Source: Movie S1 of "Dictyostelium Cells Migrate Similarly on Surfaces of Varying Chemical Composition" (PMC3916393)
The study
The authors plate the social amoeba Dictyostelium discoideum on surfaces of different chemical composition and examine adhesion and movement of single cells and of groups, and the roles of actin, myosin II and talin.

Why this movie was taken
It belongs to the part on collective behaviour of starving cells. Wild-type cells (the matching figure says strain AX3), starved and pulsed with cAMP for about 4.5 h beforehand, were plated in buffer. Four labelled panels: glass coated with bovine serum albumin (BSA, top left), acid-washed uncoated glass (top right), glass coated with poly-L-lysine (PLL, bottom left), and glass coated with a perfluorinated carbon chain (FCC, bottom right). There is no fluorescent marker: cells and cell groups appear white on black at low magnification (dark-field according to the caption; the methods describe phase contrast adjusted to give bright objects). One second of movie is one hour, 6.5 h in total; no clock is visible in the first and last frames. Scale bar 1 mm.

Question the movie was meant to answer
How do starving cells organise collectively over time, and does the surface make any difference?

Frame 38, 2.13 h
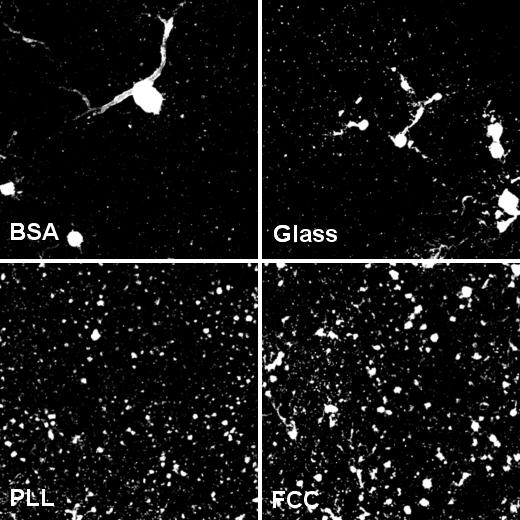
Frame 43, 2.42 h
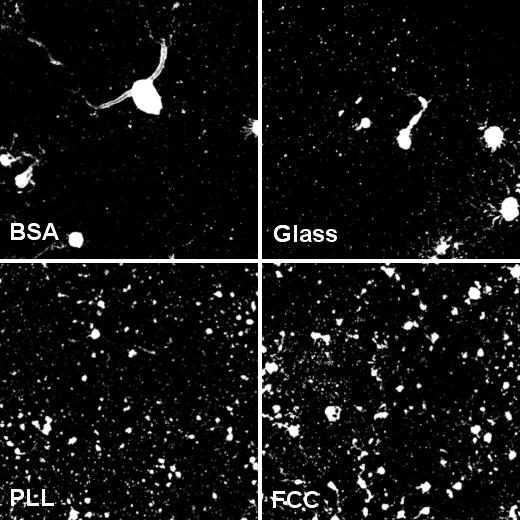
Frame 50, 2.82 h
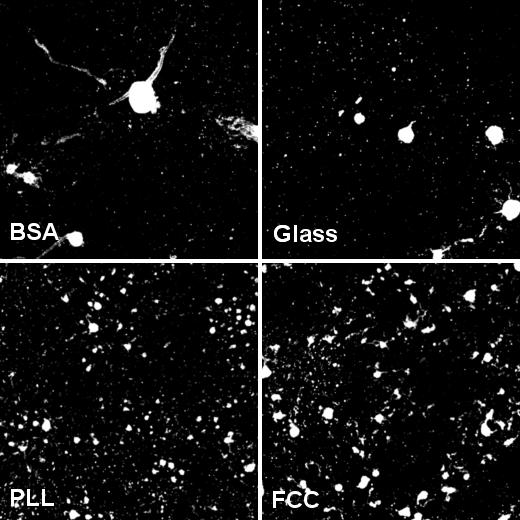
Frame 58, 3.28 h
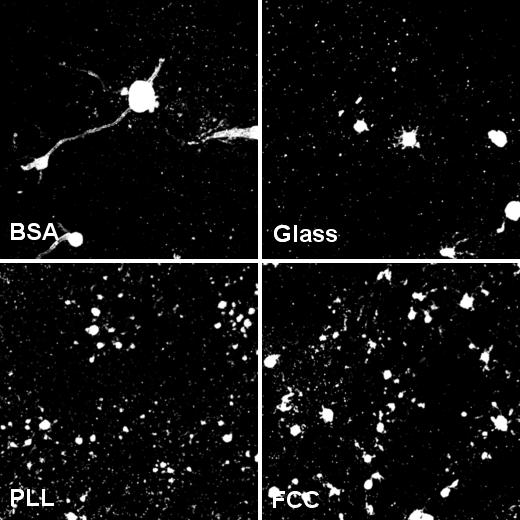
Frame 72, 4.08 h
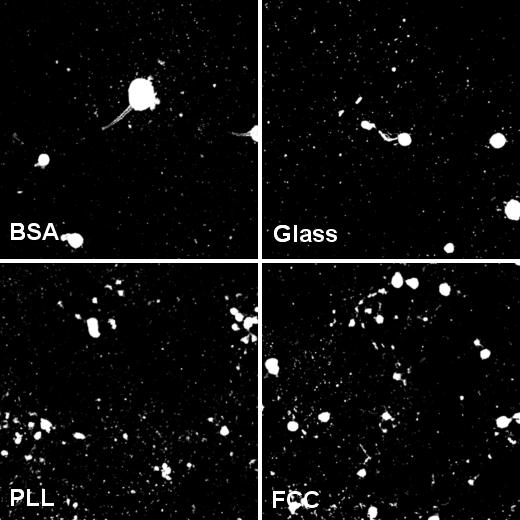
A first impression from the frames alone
A large patch of cells unravels toward the mound, then reverses and condenses back to the edge. Seen: the edge aggregate is spiky at 2.42 h and spreads into a broad patch toward the mound by 2.6-2.9 h. From 3.11 h it forms a comet, thick at the edge and frayed toward the mound, sheds a loose cloud at about 3.5 h, and withdraws to the edge by about 4.3 h. The notes treat spreading and condensing separately; together they look like a collective change of direction. The reversal roughly coincides with the mound being reconnected to a stream on its other side (2.93-3.28 h). Inference: competing cAMP centres may have swapped dominance, so a whole population changed allegiance twice. Alternatively, the patch spread by loss of cohesion and then re-cohered without any change in guidance.

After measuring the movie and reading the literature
An amoeba clump unravels, then pulls back
One compact clump of starving amoebae, half hidden at the edge of the picture, sent cells about 0.4 mm towards a larger neighbouring clump for nearly an hour and then the visible mass withdrew and packed together again; why it did so was not tested.

What could not be tested comes first: no single cell could be followed, half the aggregate is off screen, and neither cAMP nor cohesion was measured. The cause is therefore inference.

What is seen is one event. A smooth aggregate at the BSA panel's edge throws out a fringe at 2.4 h, opens into a fan, narrows to a comet that is largest at about 3.3 h, and is smooth again by 4.4 h. Its area rises from 83 to 529 px and falls to 36, and the kymograph shows movement out and then back. The first reader's description stands.

The suggested test was a sign change in motion. In the main patch the best shift goes from -1 px per frame through 0 to +2, while a static window stays at 0. Against shuffled frames, the 205-228 px zone is significant in both directions. The evidence is not uniform: nearest the edge the return is within the null, near the tip two analyses disagree, zones closest to the mound drift left even while the comet recedes, and the stream controls were imperfect. The return speed varies from 0.5 to 10 um/min with threshold. The return itself rests on that zone, the kymograph and the frames.

A change of allegiance is only partly supported. The patch shares the mound's bearing in frames 49-53, but the fan starts above it and the comet ends below it. The far-side stream attaches about 20 min before the turn, once. Loosening plus competing attraction is my best reading (50%); radial loss and recovery of cohesion (32%) and different cells going out and back (13%) remain open.

Related loosening was identified in 4 of 7 aggregates looked at individually. On glass, mound B sprouts spikes and re-rounds (0, 43, 0 outlying px at frames 54, 58, 61), while neighbour A frays and later sends a stream to it. On FCC a mound frays, re-condenses and joins a neighbour, judged by eye. Of the remaining three, one showed no cycle and two could not be assessed because of attached streams. PLL was not scored. These were chosen by eye, so no rate or surface effect follows, and only the BSA event has measured reversal.

The paper's text, Figure 4 and File S1 text do not report it, and Figure 4A jumps from 2 h to 6 h. The nearest opened paper describes small transient clusters with a 6-12 min rhythm (PMC3547869). What is left as new is one recorded case of a formed aggregate opening and closing over nearly two hours. Sparse labelling, a wider field and a cAMP reporter are needed.

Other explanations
1. Radial loss of cohesion and re-cohesion with no change in outside guidance (32%). For: fan-shaped start, spikes all round glass mound B and the FCC mound, initial bearing above the mound. Against: the patch narrowed to one direction and its flow reversed. Not excluded, because the other half is off screen.
2. Different cells make up the outgoing patch and the returning comet, e.g. cells shed by the main mound joining the edge group (13%). For: loose cells around the mound at 58-66, faint bridging strand at 58-60. Against: one continuous body in frames and kymograph. Not excluded, no tracks.
3. Whole-aggregate movement or stage drift (3%). For: the smooth edge slides into view at 39-42. Against: static debris stays in place.
4. Display, focus or contrast artefact (2%). Brightness flickers (e.g. frame 53), which makes masks and speeds noisy, but an empty edge region stays at 0-1 px and a static window at zero best shift.

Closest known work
Nearest opened: PMC3547869 (passages): wild-type-like starving cells form transient 2-D clusters reversibly, with a 6-12 min rhythm. Same: reversible clustering. Differs: small groups of cells on an electrode, not a formed aggregate with a 0.4 mm, over-one-hour excursion. PMC6408547 (passages): model of larger clusters dominating by higher frequency; same competition idea, no mound dispersal or reversal. PMC6592521 (passages): stream break-up regulated by counting factor; streams, not mounds. PMC3783435 (passages): mobile mounds in dhkD mutants; whole mounds move. PMC5396852 (passages), PMC2890595 and PMC4184345 (passages): nothing matching found. PMC6345914, PMC6478855, PMC12130873: abstract openings only. Older accounts of centres collapsing and regrouping are recalled from memory, unchecked. Left as new: one recorded case of a formed wild-type aggregate opening towards a neighbour and closing again.

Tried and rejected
First correlation pass peaked at zero shift in many windows because of static debris; repeated with background removal and controls and a shuffled null, with some disagreement near the tip, reported. Front tracker failed because the static mask covered the panel edge; the replacement gave a threshold-dependent return speed. Mound-fray score lost its seeds or was confounded by attached streams, so BSA main and BSA lower-left are unassessable; glass C showed no clear open-and-close cycle once compact, frames 60-98. Fixed windows were used for glass A and B; B's later rise to 48 outlying px at frame 72 is A's stream arriving, not a second burst. Dissolving glass streams at frames 16-27 concern streams, not mounds, and were not counted.

